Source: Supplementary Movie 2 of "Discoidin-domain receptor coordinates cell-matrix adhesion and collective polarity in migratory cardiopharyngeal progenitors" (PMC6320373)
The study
The authors examine how cardiopharyngeal progenitors (trunk ventral cells, TVCs) of the tunicate Ciona robusta migrate as pairs, a leader and a trailer, between the ventral epidermis and the trunk endoderm, and test what receptor tyrosine kinases do in this.

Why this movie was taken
It is one of a set of live recordings comparing control embryos with embryos whose TVCs express a truncated, dominant negative receptor. Here the receptor is Ddr, a collagen receptor lacking its kinase domain (Ddrdn), driven by a Foxf TVC enhancer. Red: epidermal cell membranes (EfnB>hCD4::mCherry). Green: nuclei of the B7.5 lineage (Mesp>H2B::GFP), which includes TVCs and ATMs. Coloured lines are computed tracks of the TVC nuclei, coloured by time according to the bar at lower right. Single panel, 3D confocal view. Stated time step 3.4 min (the methods say 3.5); the printed clock advances to 42 s over 43 frames, so it seems to count frames rather than real time. Scale bar 10 µm.

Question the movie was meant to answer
How do the two TVCs move, and how are they placed relative to each other and to the embryo over time, when Ddr function is altered?

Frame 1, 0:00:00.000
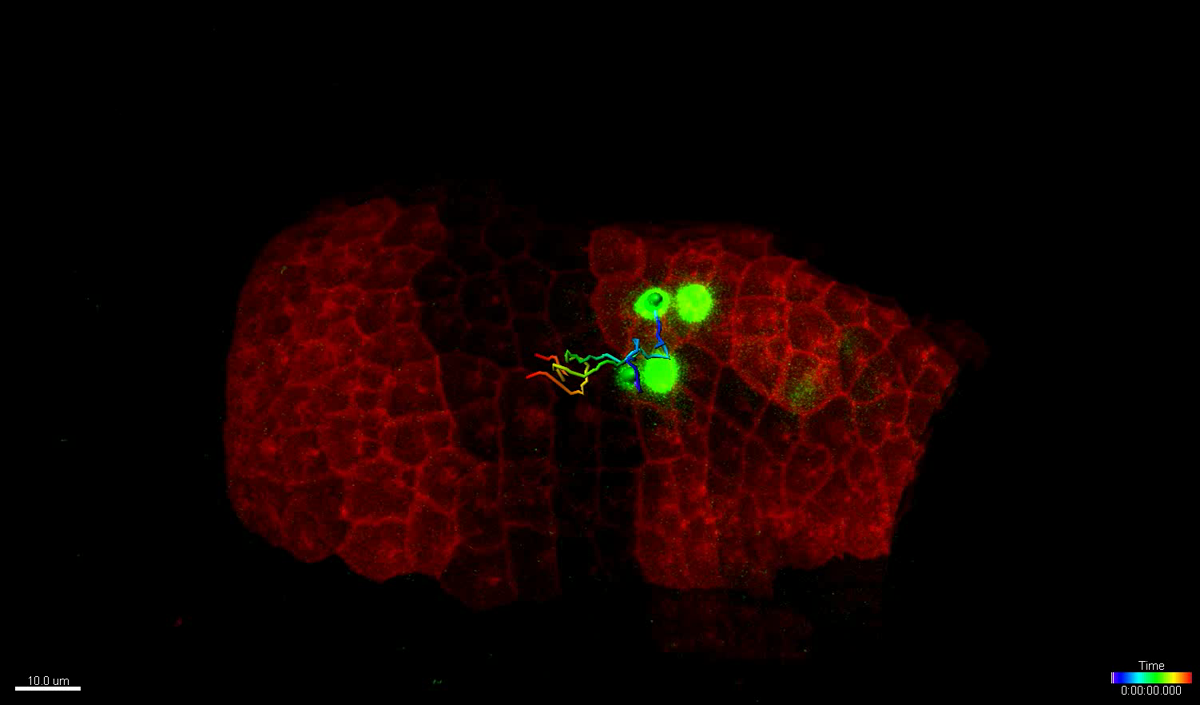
This is the trunk of a Ciona tailbud embryo, in which two B7.5-derived cardiopharyngeal progenitors (TVCs) are about to migrate. In normal embryos, each founder daughter divides asymmetrically into a small anterior TVC and a larger posterior ATM, which stays behind as tail muscle. The two TVCs then polarize as leader and trailer and crawl forward between epidermis and endoderm, gripping the matrix there. Ddr is a collagen receptor tyrosine kinase. Its kinase-less form, driven by the Foxf enhancer in the TVCs, should block its signalling and so test whether sensing collagen helps set the pair's order, adhesion or direction.

The pair seems to be at the starting line. H2B::GFP marks four prominent nuclei in two couples, and the tracks begin at the anterior nucleus of each, so these are probably the TVCs beside their larger, brighter ATM sisters, soon after division. The TVC nuclei lie about 11 µm apart across the embryo's long axis, not yet in single file. The tracks preview the whole movie: the cells first come together, then advance some 15–20 µm anteriorly, so migration is not abolished. mCherry outlines an intact epidermal sheet, its weaker central band probably reflecting uneven transgene expression. Endoderm and TVC membranes are unlabelled, so protrusions cannot be judged.

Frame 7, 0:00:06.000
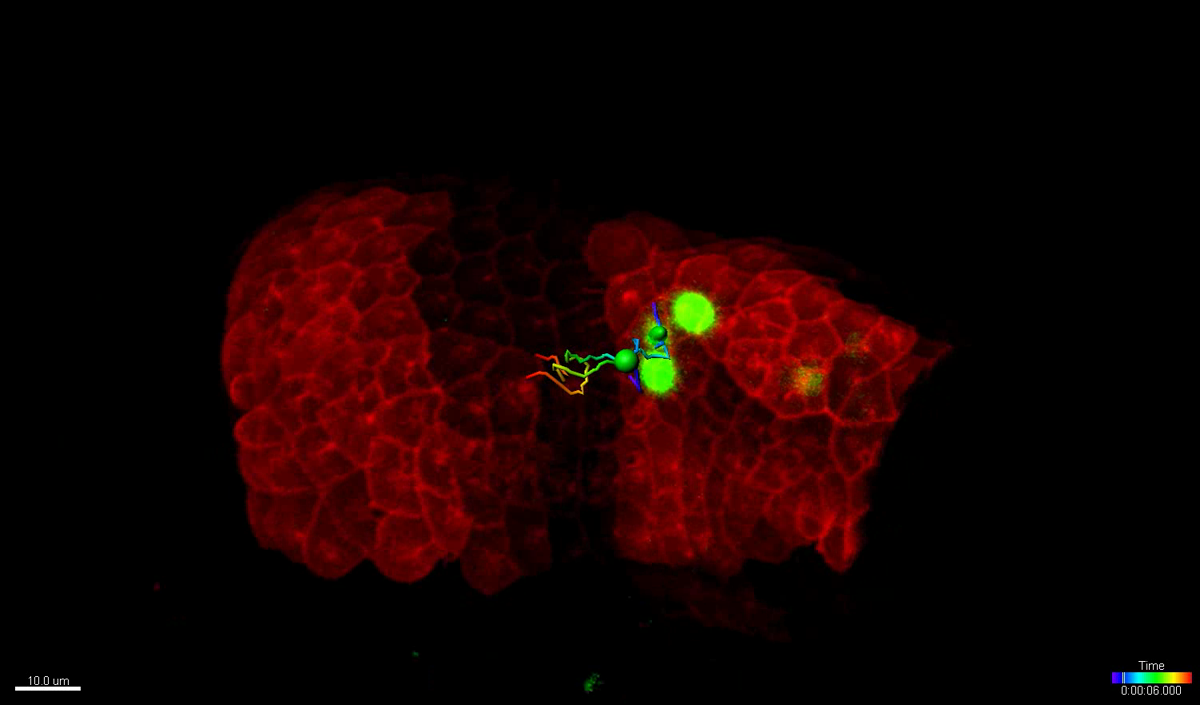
The two TVCs are closing ranks before setting off. Over about 20 min at the stated time step, the distance between their nuclei roughly halves, to about 6 µm in this projection. Through the first half both nuclei drift 2–3 µm the same way across the axis, leaving their spacing little changed; they then converge mostly across the embryo's axis, with only about a micron of forward progress. The ATM nuclei stay nearly in place, so the TVCs are shifting relative to their sisters rather than being carried by the whole tissue.

The TVC that began slightly ahead still is, by about 5 µm, which makes it the probable leader, although the pair is still oblique rather than in single file. Ddrdn has evidently not stopped the cells from moving together at this stage. They are probably making contact and polarizing, but without a membrane marker neither contact nor protrusions can be confirmed. The epidermis bends and changes outline around them, probably as the embryo elongates or turns, so small displacements should be read cautiously.

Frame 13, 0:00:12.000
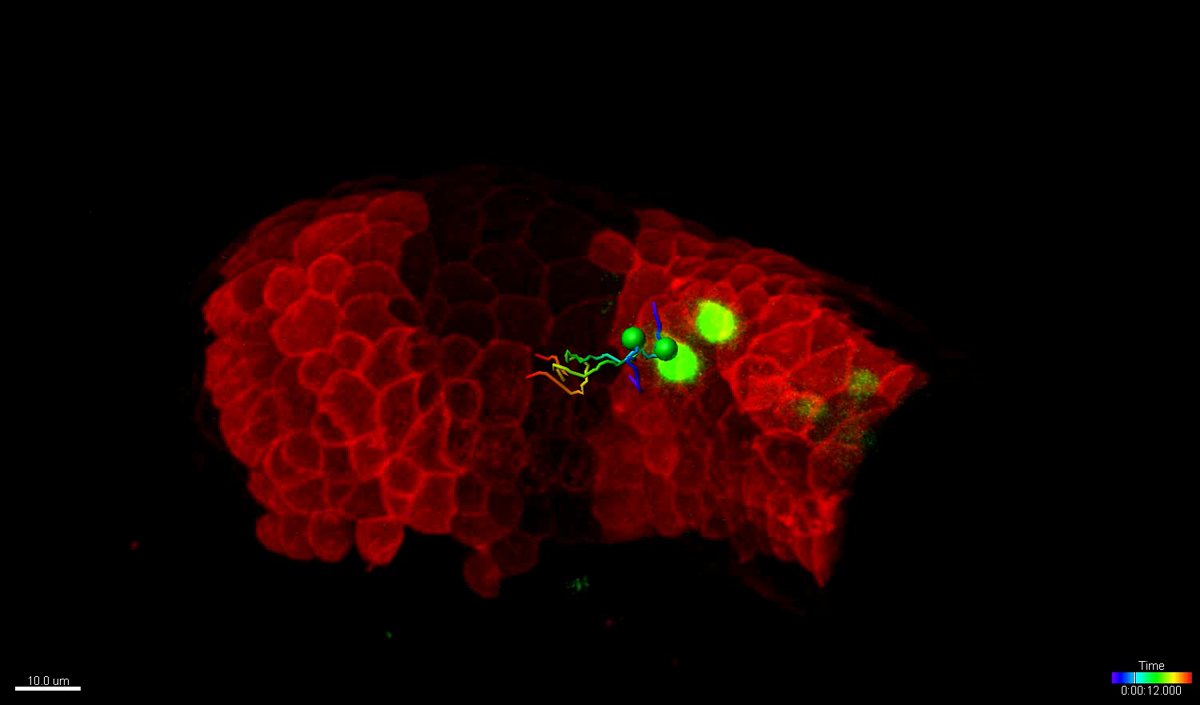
The TVCs are rearranging rather than setting off: over another 20 min or so, neither nucleus gains ground anteriorly in the image. The pair instead turns toward single file. The probable leader shifts about 3 µm across the embryo's axis, mostly in the second half, while the trailer drifts about 2 µm the opposite way. Their sideways order reverses, but the leader stays about 5 µm ahead. Their nuclei approach to about 4 µm, then separate slightly.

The ATM nuclei move about 3 µm posteriorly, so the TVCs are still gaining distance from their sisters. Embryo bending or rolling probably contributes, since the ATM axis also turns, but much less than the TVC axis. The cells may be sliding around each other as they establish contact. Whether Ddrdn causes this delay or sidestepping cannot be judged without the control.

The anterior epidermis is entering mitosis: many cells bulge and round up, and at the end of the interval some rounded cells have split into pairs of smaller round daughters, which stress alone would not produce.

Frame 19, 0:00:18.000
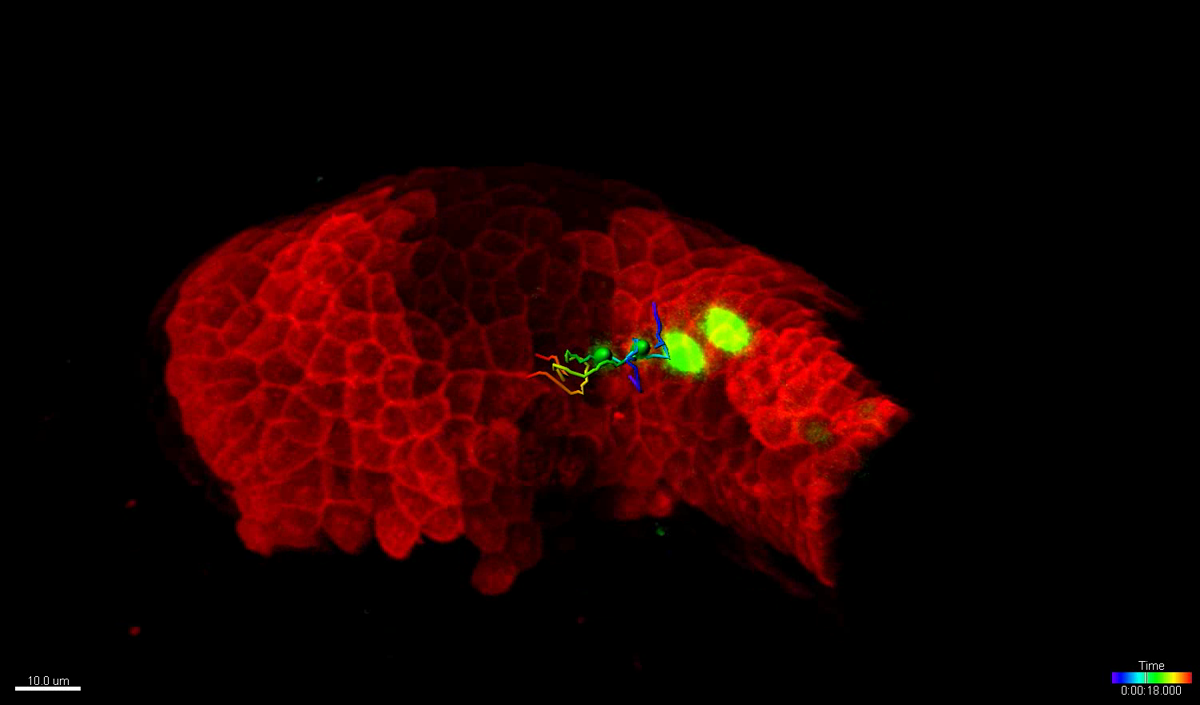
The TVCs have now started migrating forward, as a leader and trailer. After a brief pause or slight setback, both nuclei advance: the leader gains about 5 µm in roughly 10 min and then nearly stops, while the trailer follows by about 4 µm. Their spacing widens only slightly, to about 6 µm, and their sideways offset falls to about 1 µm, so the pair is close to single file. This is probably coordinated crawling, with the trailer held by contact or following a shared cue. The ATM nuclei shift slightly posteriorly, and the leader passes from beneath the brighter posterior epidermis into the weakly labelled band, so embryo elongation alone is unlikely to explain the advance. Ddrdn therefore does not prevent polarized, paired movement, although its effect on speed or path needs the control.

The round of epidermal divisions spreads: the remaining large rounded anterior cells give way to smaller, closely packed ones, cells of the weakly labelled band around the TVCs' path are cut into smaller cells too, and those near the tail base follow later. The wave of mitosis is thus passing through the epidermis around the migrating pair.

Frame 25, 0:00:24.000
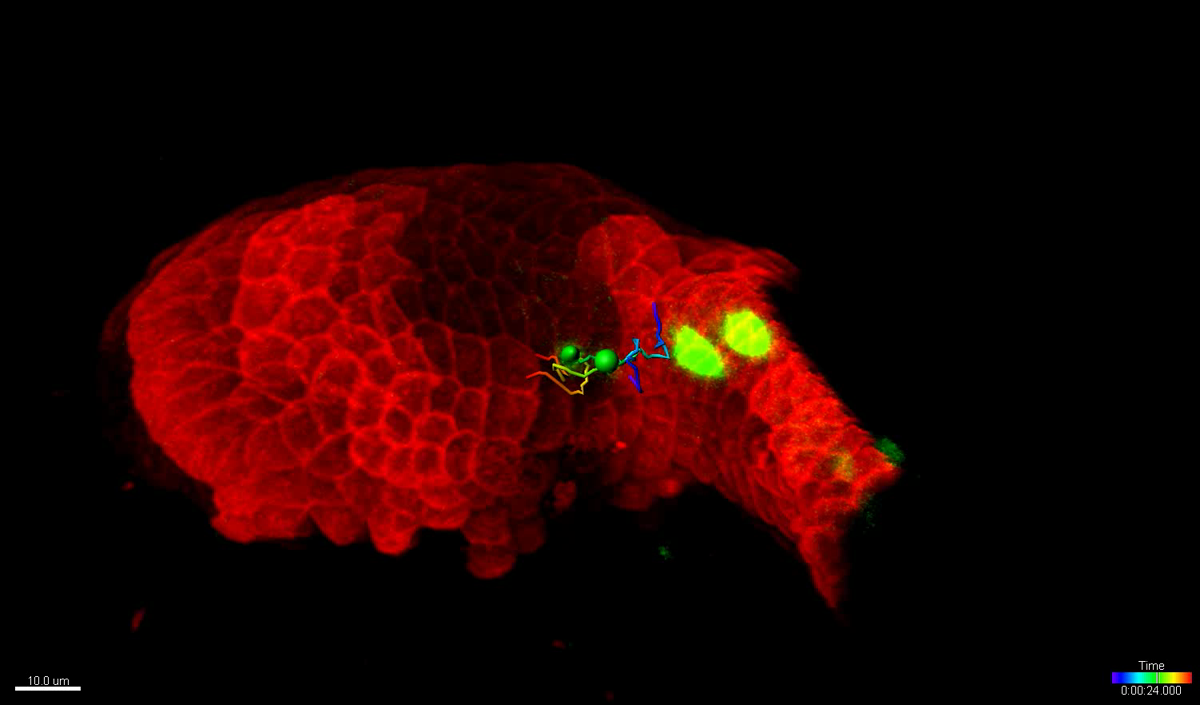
The TVC pair is now migrating steadily as a unit. Over about 20 min both nuclei advance about 5 µm anteriorly, roughly 0.25 µm/min, and their spacing stays at 5–6 µm. The trailer gains ground early and then pauses briefly while the leader keeps moving, so the trailer is not simply dragged at a fixed distance. It also crosses the leader's path by about 2 µm early on, ending slightly on the opposite side. The order is still preserved, so leader–trailer polarity appears stable despite Ddrdn, with contact or a shared cue probably keeping the two in step.

The ATM nuclei shift 2–3 µm posteriorly, widening the gap from their TVC sisters by about 7 µm. The trunk's anterior end also extends about 6 µm and the tail bends further, so embryo lengthening contributes. However, the epidermis around the pair, including the rear border of the weakly labelled band, barely moves forward, which supports active crawling beneath it.

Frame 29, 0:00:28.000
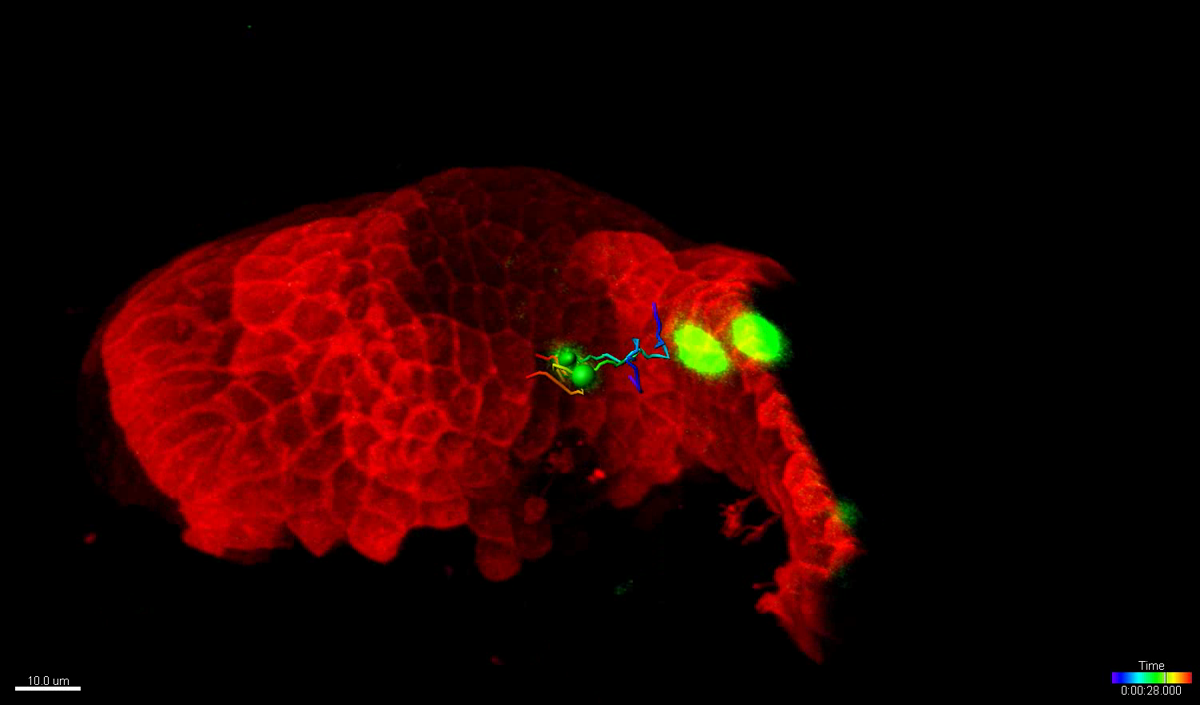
The leader has stalled while the trailer keeps crawling, so the TVC pair is compacting. Over about 14 min the leader's nucleus moves less than a micron, whereas the trailer's advances nearly 4 µm at about its earlier speed, drifting some 2 µm sideways. Their spacing falls from about 5.5 to 3.5 µm, and near single file becomes an oblique, almost side-by-side arrangement. The leader's axial lead halves to about 2.5 µm, so the stable polarity I inferred earlier now looks less secure.

The trailer is probably generating its own traction, since a passively towed cell should not keep approaching a stationary leader. The leader may have lost grip or direction, as might follow from Ddrdn, but a normal pause or nuclear movement within the cell could look similar.

The tail swings and partly rolls, and the trunk front extends about 4 µm, yet the ATM nuclei shift little, so body movement does not readily explain the TVCs' convergence.

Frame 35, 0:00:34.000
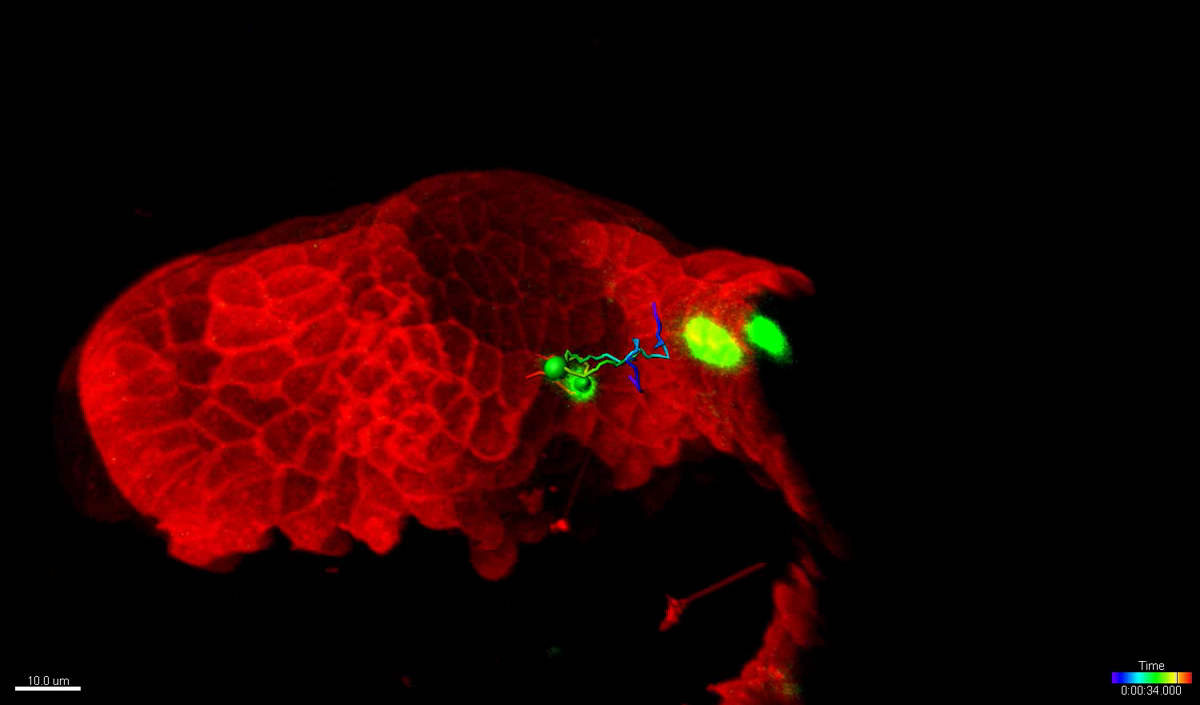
The TVC pair has swapped places: the former trailer now leads. Over about 20 min, its nucleus passes alongside the former leader's early on, advances about 4 µm, then nearly stops. The former leader instead backs up about 3 µm, then slips nearly 4 µm sideways while recovering about 1 µm forward. Their spacing dips below 3 µm during passing and reopens to about 5 µm, leaving an oblique pair with the new leader roughly 4 µm ahead. This overturns my earlier inference of stable leader–trailer polarity.

Both cells are evidently motile enough to take the front, so the roles look positional here, not locked in. Unperturbed TVCs are reported to stay committed to their leader and trailer places (PMC8700272), so the exchange is unusual. Weakened collagen sensing under Ddrdn could loosen the leader's grip or polarity, but this one embryo does not show the cause. Trunk lengthening (about 3–4 µm at its front) and the 2 µm posterior ATM shift cannot by themselves make adjacent nuclei exchange order. Rolling could exaggerate the crossing in projection, and the anterior epidermis does drift about 2 µm in the direction of the sideways slip.

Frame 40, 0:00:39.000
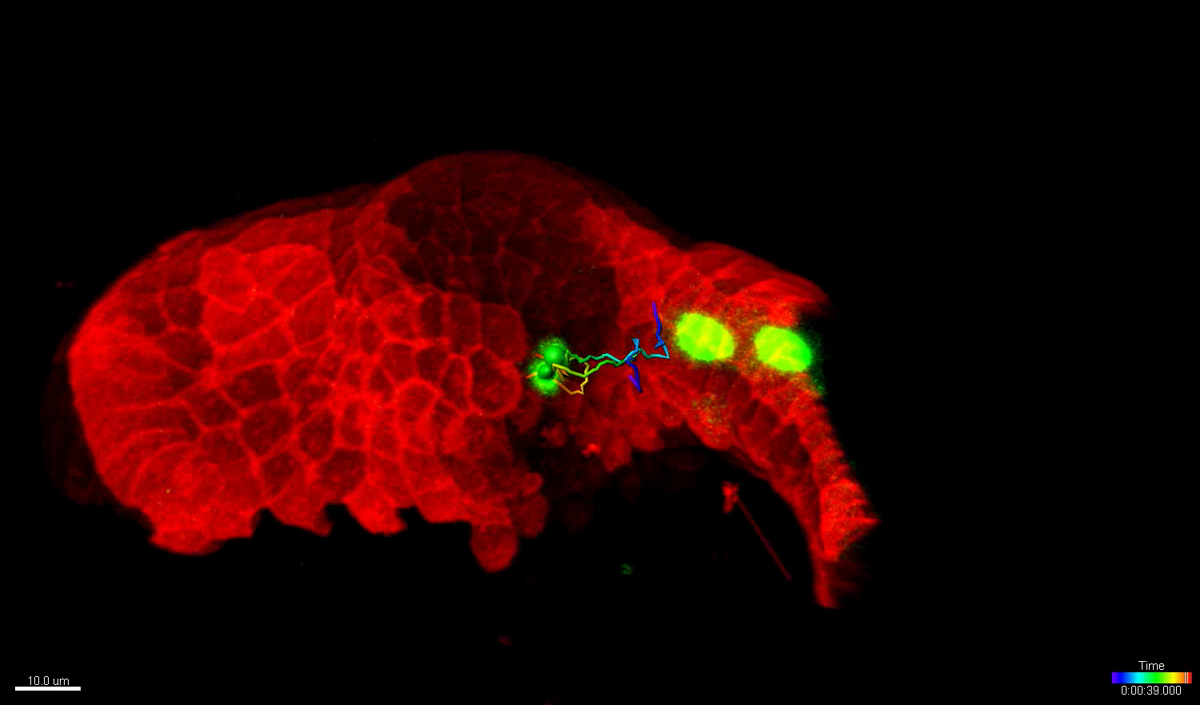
The TVCs are losing single file again, so the swap I described was not a settled change of leader. Over about 17 min the original leader regains the front: after a small setback its nucleus advances about 6 µm, nearly 5 of them in the last 7 min or so, while the cell that had overtaken it makes almost no net axial progress. Their nuclei close from about 4.5 to 3 µm and sit obliquely, nearly side by side, the original leader only 1.5–2 µm ahead.

Each cell can evidently advance while its partner stalls, so the pair probably stays together by contact or confinement while competing for the front. This alternation would fit weak polarity or matrix grip under Ddrdn, since unperturbed pairs are reported to keep their order (PMC8700272), but one embryo cannot show the cause.

The late 3 µm sideways shift shared by both nuclei coincides with the tail swinging, the posterior ATM nucleus shifting and the epidermis around the pair sliding about 5 µm the same way, so it is probably mostly body rolling. Rolling could also exaggerate the side-by-side arrangement, though the trunk front extends only 1–2 µm, too little to explain the overtaking.

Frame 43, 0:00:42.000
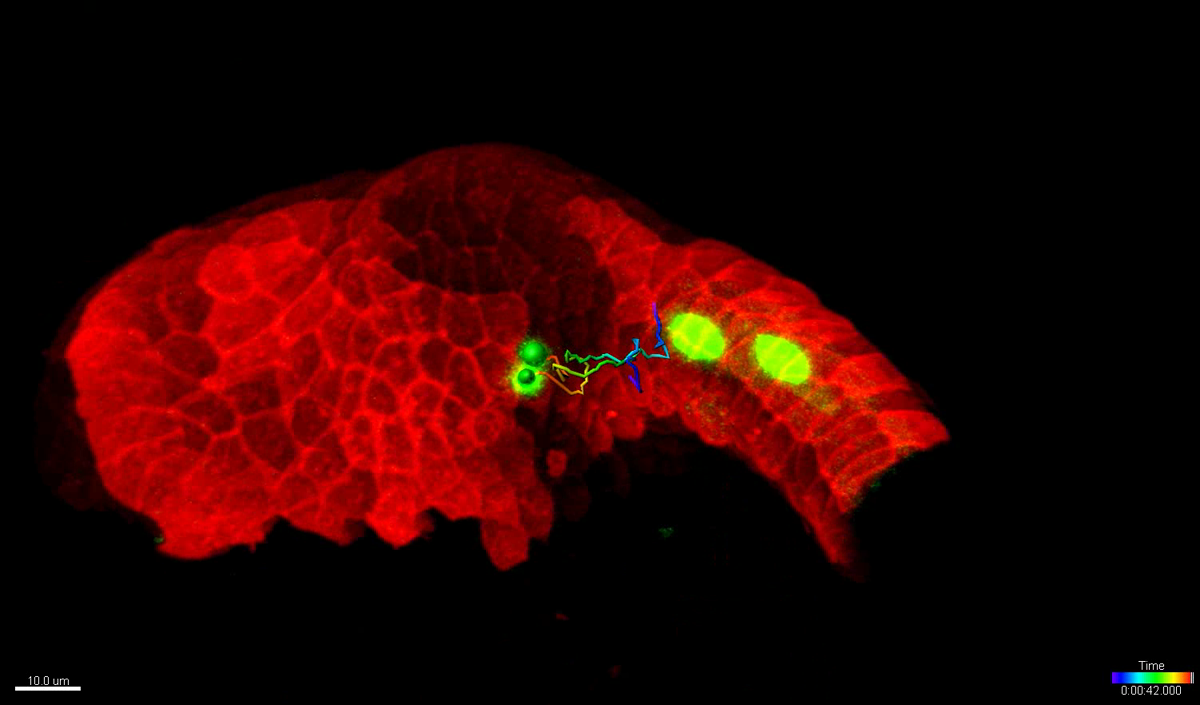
The TVC pair keeps migrating with the lead still unsettled, and ends almost abreast. Over about 10 min both nuclei advance roughly 2–3 µm anteriorly, about 0.2–0.3 µm/min. The original leader moves on in each interval while its partner hangs back, so its lead grows from under 2 to about 3 µm; the partner then catches up by more than 3 µm in the last interval, leaving the leader only about 1 µm ahead. Their spacing opens from about 3 to 4 µm, by the end mostly sideways.

The trunk front and the rear edge of the brighter anterior epidermis barely move as the TVCs reach that edge, so this is probably crawling. The tail swings outward and probably rolls, but the ATM nuclei shift only 1–2 µm.

The TVCs have thus travelled some 16–19 µm along the embryo with Ddrdn expressed, so loss of order has not meant loss of motility. In other cells, DDRs strengthen integrin-based adhesion to collagen (PMC3527415), and in Ciona Ddrdn is reported to alter integrin-mediated matrix adhesion and abolish the pair's polarization (PMC8700272); weaker adhesion here might leave both TVCs able to compete for the front. For this embryo that remains a guess, and one final arrangement, seen in projection, may be transient.

